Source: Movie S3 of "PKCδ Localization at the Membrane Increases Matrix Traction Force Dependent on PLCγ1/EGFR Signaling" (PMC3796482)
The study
The authors ask how the position of the kinase PKCδ in a fibroblast affects its contraction, shape and movement. They use mouse NR6-WT fibroblasts (a 3T3 variant with reconstituted full-length EGF receptor) stably expressing either PKCδ-CaaX, with a farnesylation site that sends it to the membrane, or PKCδ-SaaX, the non-targeted control.

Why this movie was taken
Movies S2 and S3 share one caption; its numbering makes this one the PKCδ-SaaX control. Cells were given 5 nM EGF and 5 nM insulin, insulin being added to increase farnesylation. In the matching experiment endogenous PKCδ was knocked down by siRNA. Single greyscale panel; the channel is not stated, but it is probably the separate GFP made from the same vector, which marks expressing cells and not PKCδ position. 20X objective, 0.35 µm per pixel, one frame every 15 min for 5 h. Whether the factors were added exactly at the first frame is not stated.

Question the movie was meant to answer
How do the outline and position of fibroblasts with non-targeted PKCδ behave over 5 h in EGF and insulin?

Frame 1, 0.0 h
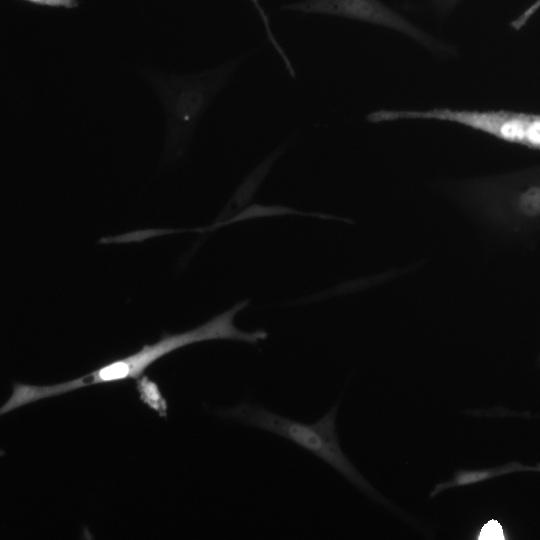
These mouse fibroblasts move by extending the front, gripping the substrate, pulling the body forward with actomyosin and releasing the tail. In NR6-WT fibroblasts, EGF receptor signalling activates PLCγ and PKCδ, and myosin light chain activation lies downstream of PKCδ (PMC1839898). PLCγ makes diacylglycerol, the membrane lipid that recruits PKCδ, so the pathway leads to contraction. In PKCδ-CaaX a farnesyl anchor would hold the kinase at the membrane. In SaaX, the control here, that anchor is absent, so any membrane recruitment should depend on normal signals. The movie asks whether such cells stay spread and keep moving under EGF and insulin.

At this first time point the fibroblasts are sparse, adherent and mostly elongated. Many are spindles with long, thin processes, and a few are triangular with several arms. The brightest cell seen nearly whole has a forked end, suggesting two competing protrusions, and a flared opposite end that reaches the edge of the field. Such stretched bodies imply adhesions at both ends resisting the cell's own tension, with no sign of general collapse. The signal fills cytoplasm and often nucleus, as free GFP would, and its wide range suggests unequal expression. The dark oval beside the bright nucleus is probably a vacuole, and the ragged body touching this cell may be a compact blebbing cell, a dying cell or a fragment. One frame cannot show direction of movement.

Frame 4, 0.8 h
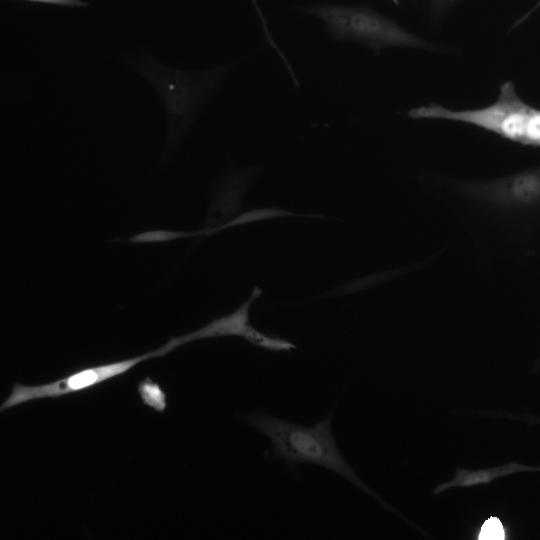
The fibroblasts are remodelling their ends independently, so protrusion and contraction run side by side with no general collapse. In the forked cell, the lower arm ruffles by 0.2 h and lengthens until 0.5 h, then largely stalls. Meanwhile the nucleus slides toward the opposite, flared end, and the cytoplasm between narrows to a neck. Both ends still grip, so this cell is probably contesting its polarity rather than travelling. The dark vesicles now in the ruffled arm may be macropinosomes, which EGF-driven ruffling produces in other cells. The ragged body stays put and compacts as the cell withdraws, so it is separate.

The bright cell with two nuclei steadily retracts its long process while a new arm emerges from its body by 0.5 h, suggesting a change of direction. The crossing spindle shortens at both ends, leaving a faint trailing thread, while its dim neighbour becomes shorter and broader. Some actomyosin retraction therefore occurs without the farnesyl anchor, though PKCδ's share cannot be read here.

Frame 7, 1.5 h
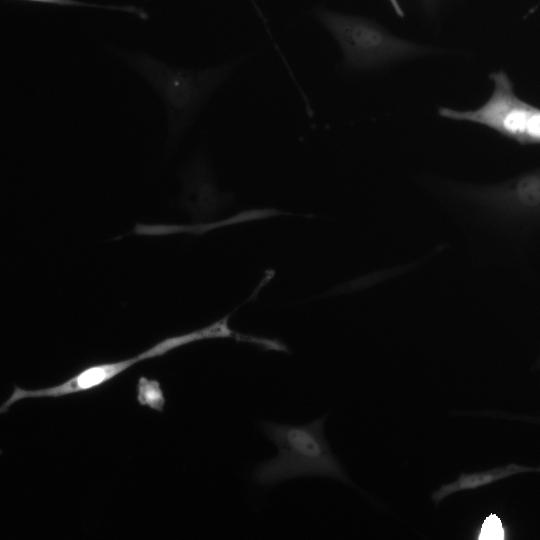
The fibroblasts are still probing and withdrawing, and some now reposition their bodies. In the forked cell the upper arm shoots out by 1.0 h as the lower one thins. Both are shorter at 1.2 h, when the upper tip gathers into a bright knob, and both are extended again at 1.5 h. This suggests weak, short-lived adhesions, with contraction repeatedly pulling the arms back. The cytoplasm between them withdraws toward the body, where dark vesicles now collect, as inward-moving macropinosomes might. The nucleus begins to reverse its earlier slide and moves toward the fork while the flared end narrows, so polarity remains unsettled.

The multipolar cell below pulls in or drains its long tail while spreading a broad lamella on another side, possibly turning. The two-nucleus cell keeps shortening its old process at a nearly steady rate as its new arm grows, and a line of small, immobile puncta lies along the path it has vacated, probably membrane left on the substrate as retraction fibres break. The spindle's dim neighbour shifts along it. Tail release and protrusion thus continue without the farnesyl anchor. The ragged body's changing lobes resemble blebbing, which can mark either death or a living, highly contractile cell that has lost adhesion.

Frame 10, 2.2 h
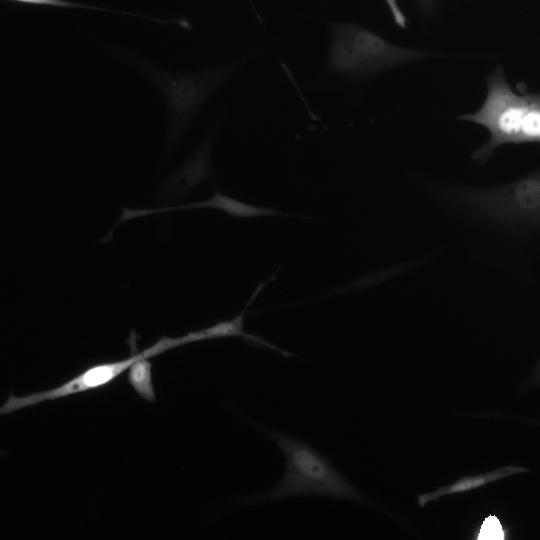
The compact, blebbing cell beside the forked fibroblast re-spreads and polarizes, so it is alive. Its lobes are gone by 1.8 h, when it is a tapered spindle. By 2.0 h it reaches the forked cell, and by 2.2 h a thin process clearly emerges beyond it, while an intact nucleus becomes visible. Probably cortical contraction eased enough for actin protrusion and new adhesions to take over; such rounding can be reversible.

In the forked cell, the junction regains most of the ground it lost as both arms thin and lose their bright tips. The arms are therefore probably draining back into the fork, with neither chosen as a front, and the nucleus settles after moving about half its length toward them. The multipolar cell draws its broad lamella into a narrow arm, refills its tail and shifts its nucleus tailward, so no turn toward the lamella has held. The two-nucleus cell sends out another arm from 1.8 h as its old process shortens. Without the farnesyl anchor, these cells contract locally yet keep re-extending.

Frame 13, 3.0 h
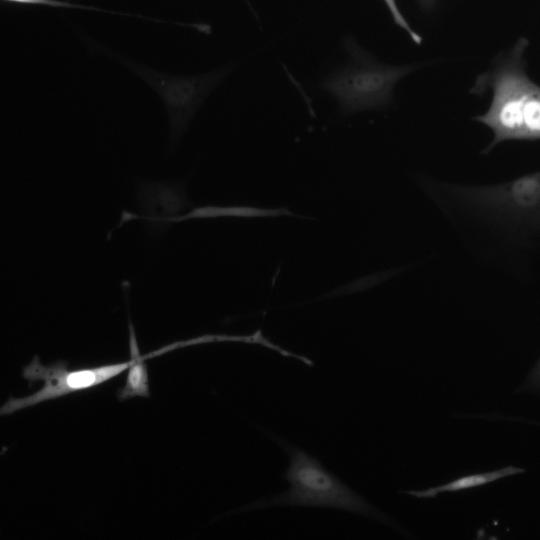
The forked fibroblast now seems to be resolving its polarity away from the fork. By 2.8 h it pushes a ruffled, vesicle-containing lamella from the side of its nuclear end, and by 3.0 h the nucleus moves about half its length toward it. The shaft thins and the upper arm drains to a beaded thread. The fork's junction nevertheless slides outward by most of a nuclear length, toward a lower tip that hardly moves. It is therefore not advancing as a front: the two arms are probably merging as tension straightens the shaft, turning the fork into a single tail. Fresh vesicles in the new lamella again fit macropinocytosis.

The re-spread cell drives its process steadily past the forked cell and flares its other end by 3.0 h, strengthening the case for recovery. The two-nucleus cell enlarges its upper arm as a lower one thins. The dim cell beside it carries its nucleus more than one nuclear length and sprouts a new arm, while the spindle's neighbour spreads across the spindle with its nucleus still on the original side. Protrusion and translocation thus remain coupled without the farnesyl anchor.

The very bright rounded cell at the field edge shrinks from view at 2.5 h and is gone by 2.8 h, leaving puncta; it may have detached or lysed.

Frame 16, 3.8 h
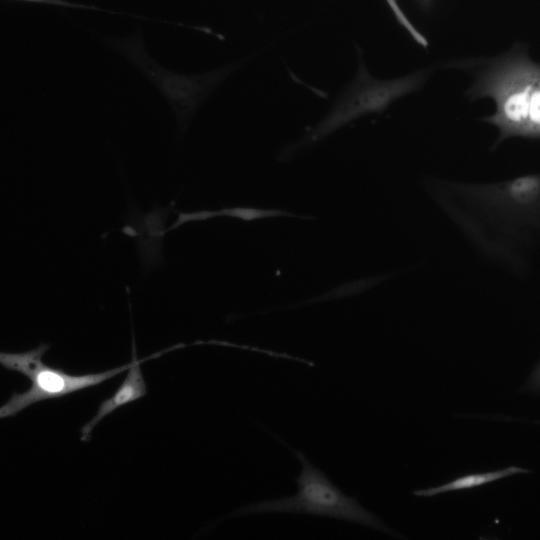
The forked fibroblast now moves its body away from its fork, supporting the earlier reading. Its upper arm is gone by 3.2 h, leaving a punctum near its former tip, probably a membrane remnant still stuck to the substrate after the arm broke or retracted. The remaining tail drains to a beaded thread while its tip stays anchored, so the body advances faster than rear adhesion releases. The new lamella spreads as the nucleus follows by about one nuclear length, but an older arm persists alongside it, giving the front two branches.

The re-spread cell reverses: its process past the forked cell thins to a thread while the flared end grows an arm from 3.2 h and the nucleus follows. Where the dim neighbour crosses the spindle, the spindle's process bends, then thins around a bright bead, probably pulled by the neighbour. The dim cell near the two-nucleus cell also elongates strongly.

A thin process reaching in from a cell outside the field loses its stem by 3.2 h. Its end, apparently cut off, shortens to about half by 3.5 h and re-extends by 3.8 h, as a fragment with a working cytoskeleton might. Without the farnesyl anchor, protrusion and nuclear movement still outpace tail release.

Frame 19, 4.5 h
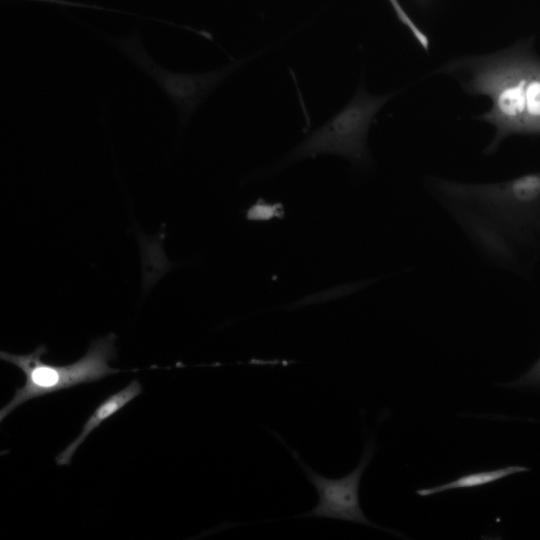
The forked fibroblast reopens its polarity: a protrusion appears beside its tail base at 4.0 h and becomes a broad lamella by 4.5 h, while the nucleus barely advances. Its arched tail straightens by 4.2 h into a string of beads, probably because adhesions along its length released while the far end still gripped under tension. By 4.5 h that end has begun to slip back. In retraction fibres of other cells, raised membrane tension can make bulges form (PMC11900186), so the beads fit a thin tube being stretched.

The re-spread cell does complete rear release, drawing in its thread until none remains at 4.5 h and travelling on as a spindle. The multipolar cell starts a ruffled arm at 4.0 h that is long and thin by 4.5 h, and its nucleus shifts.

The crossed spindle collapses between 3.8 and 4.0 h into a lobed, bleb-like body that smooths somewhat by 4.5 h, just as the neighbour's nucleus gets across. Adhesion loss with strong cortical contraction would explain this speed, perhaps triggered by the neighbour's pull. The cell keeps essentially all its signal, so it has not lysed; death with an intact membrane or reversible rounding remain possible. Thus even without the farnesyl anchor, abrupt collapse can occur, though PKCδ's role cannot be read here.

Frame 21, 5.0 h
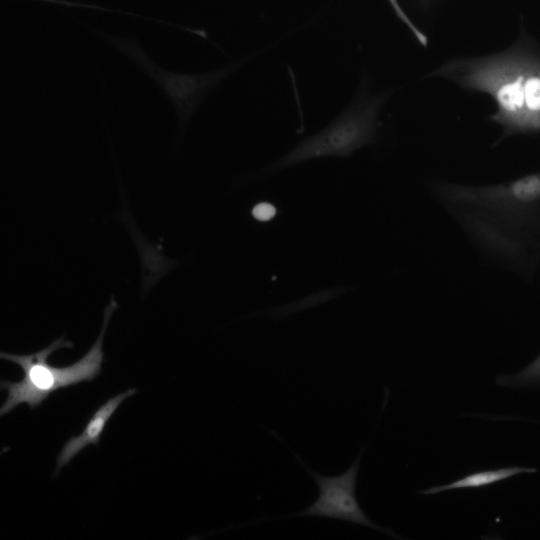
The forked fibroblast finally releases its rear. Its beaded tail recoils to about a quarter of its length by 4.8 h, crumpling as it goes, and is gone by 5.0 h, so the far adhesion probably gave way and stored tension pulled the thread home. The beads come back together, so the tail was probably still a continuous tube. Release does not settle its polarity: the lamella at the former tail base narrows into a long arm and another arm lengthens near the nucleus.

The re-spread cell travels on, widening its front by 5.0 h as the nucleus follows and the rear tapers. The two-nucleus cell's dim neighbour and the faint spindle also advance, the spindle drawing in its rear.

The collapsed cell still has lobes at one end at 4.8 h but is a smooth oval by 5.0 h. Blebbing has stopped without visible fragmentation or loss of signal, which argues against lysis, but reversible rounding, mitotic rounding and death with an intact membrane all remain possible. Most other control cells end still spread or elongated and remodelling under EGF and insulin.

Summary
These fibroblasts move by extending protrusions, gripping the substrate, advancing the body and releasing the rear. In this movie the steps ran out of phase within each cell. From 0 to 1.5 h the forked cell extended and withdrew competing arms while its nucleus slid back and forth. A compact, blebbing cell re-spread by about 2 h and later travelled as a spindle. From 2.8 h the forked cell extended a lamella away from its fork, whose arms merged into one tail. Its nucleus followed by 3.8 h, while the anchored tail thinned into beads and recoiled by 5.0 h. New arms then reopened its polarity. The multipolar cell kept exchanging arms and ended star-shaped, its nucleus displaced by about two nuclear lengths. One crossed spindle collapsed between 3.8 and 4.0 h and was a smooth oval at 5.0 h, without losing its signal. Actomyosin contraction probably drove the retractions, but myosin, adhesions and PKCδ activity were not imaged.

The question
Most SaaX fibroblasts stayed spread or elongated for 5 h, with outlines that kept changing as arms formed and retracted. Movement was uneven. Comparing 0.0 and 5.0 h, the dim upper cell and the crossed spindle's neighbour travelled farthest, about four nuclear lengths. The forked, re-spread and multipolar cells shifted by two or more, whereas the triangular cell and the lower spindle moved less than one. The frames at 1.5, 3.0, 3.8 and 5.0 h show no general collapse, but one spindle did round. The movie therefore answers the descriptive question clearly for this small field. It answers the role of PKCδ position only partly at best. In the companion CaaX movie, several cells have compact bodies with many branched arms, but that too is one field and was only looked at, so the effect needs several fields and measured areas and tracks.

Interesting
First, a process tip from a cell outside the field appears separated by 3.2 h, when its stem is gone. It shortens to about half by 3.5 h, re-extends by 4.0 h and keeps its form through 5.0 h. It may be a cell fragment with its own cytoskeleton. I am moderately unsure, because a faint connecting thread could be missed; a membrane dye, and bleaching the tip to test for refilling from the parent, would decide.

Second, one compact, blebbing cell recovered, while a spindle collapsed within about 15 min as its neighbour crossed it. Rounding may be a reversible contractile state that a neighbour's pull can trigger. I am confident of the recovery, and that the spindle did not lyse by 5.0 h, but unsure of the trigger. Longer, faster imaging with death and mitosis markers, plus mechanical pulling, would test it.

Third, the forked cell's tail beaded before recoiling. In retraction fibres of other cells, raised membrane tension can produce bulges (PMC11900186), so beading may precede release. The sequence is clear but the cause is a guess; imaging membrane, paxillin and myosin with and without blebbistatin would test it.

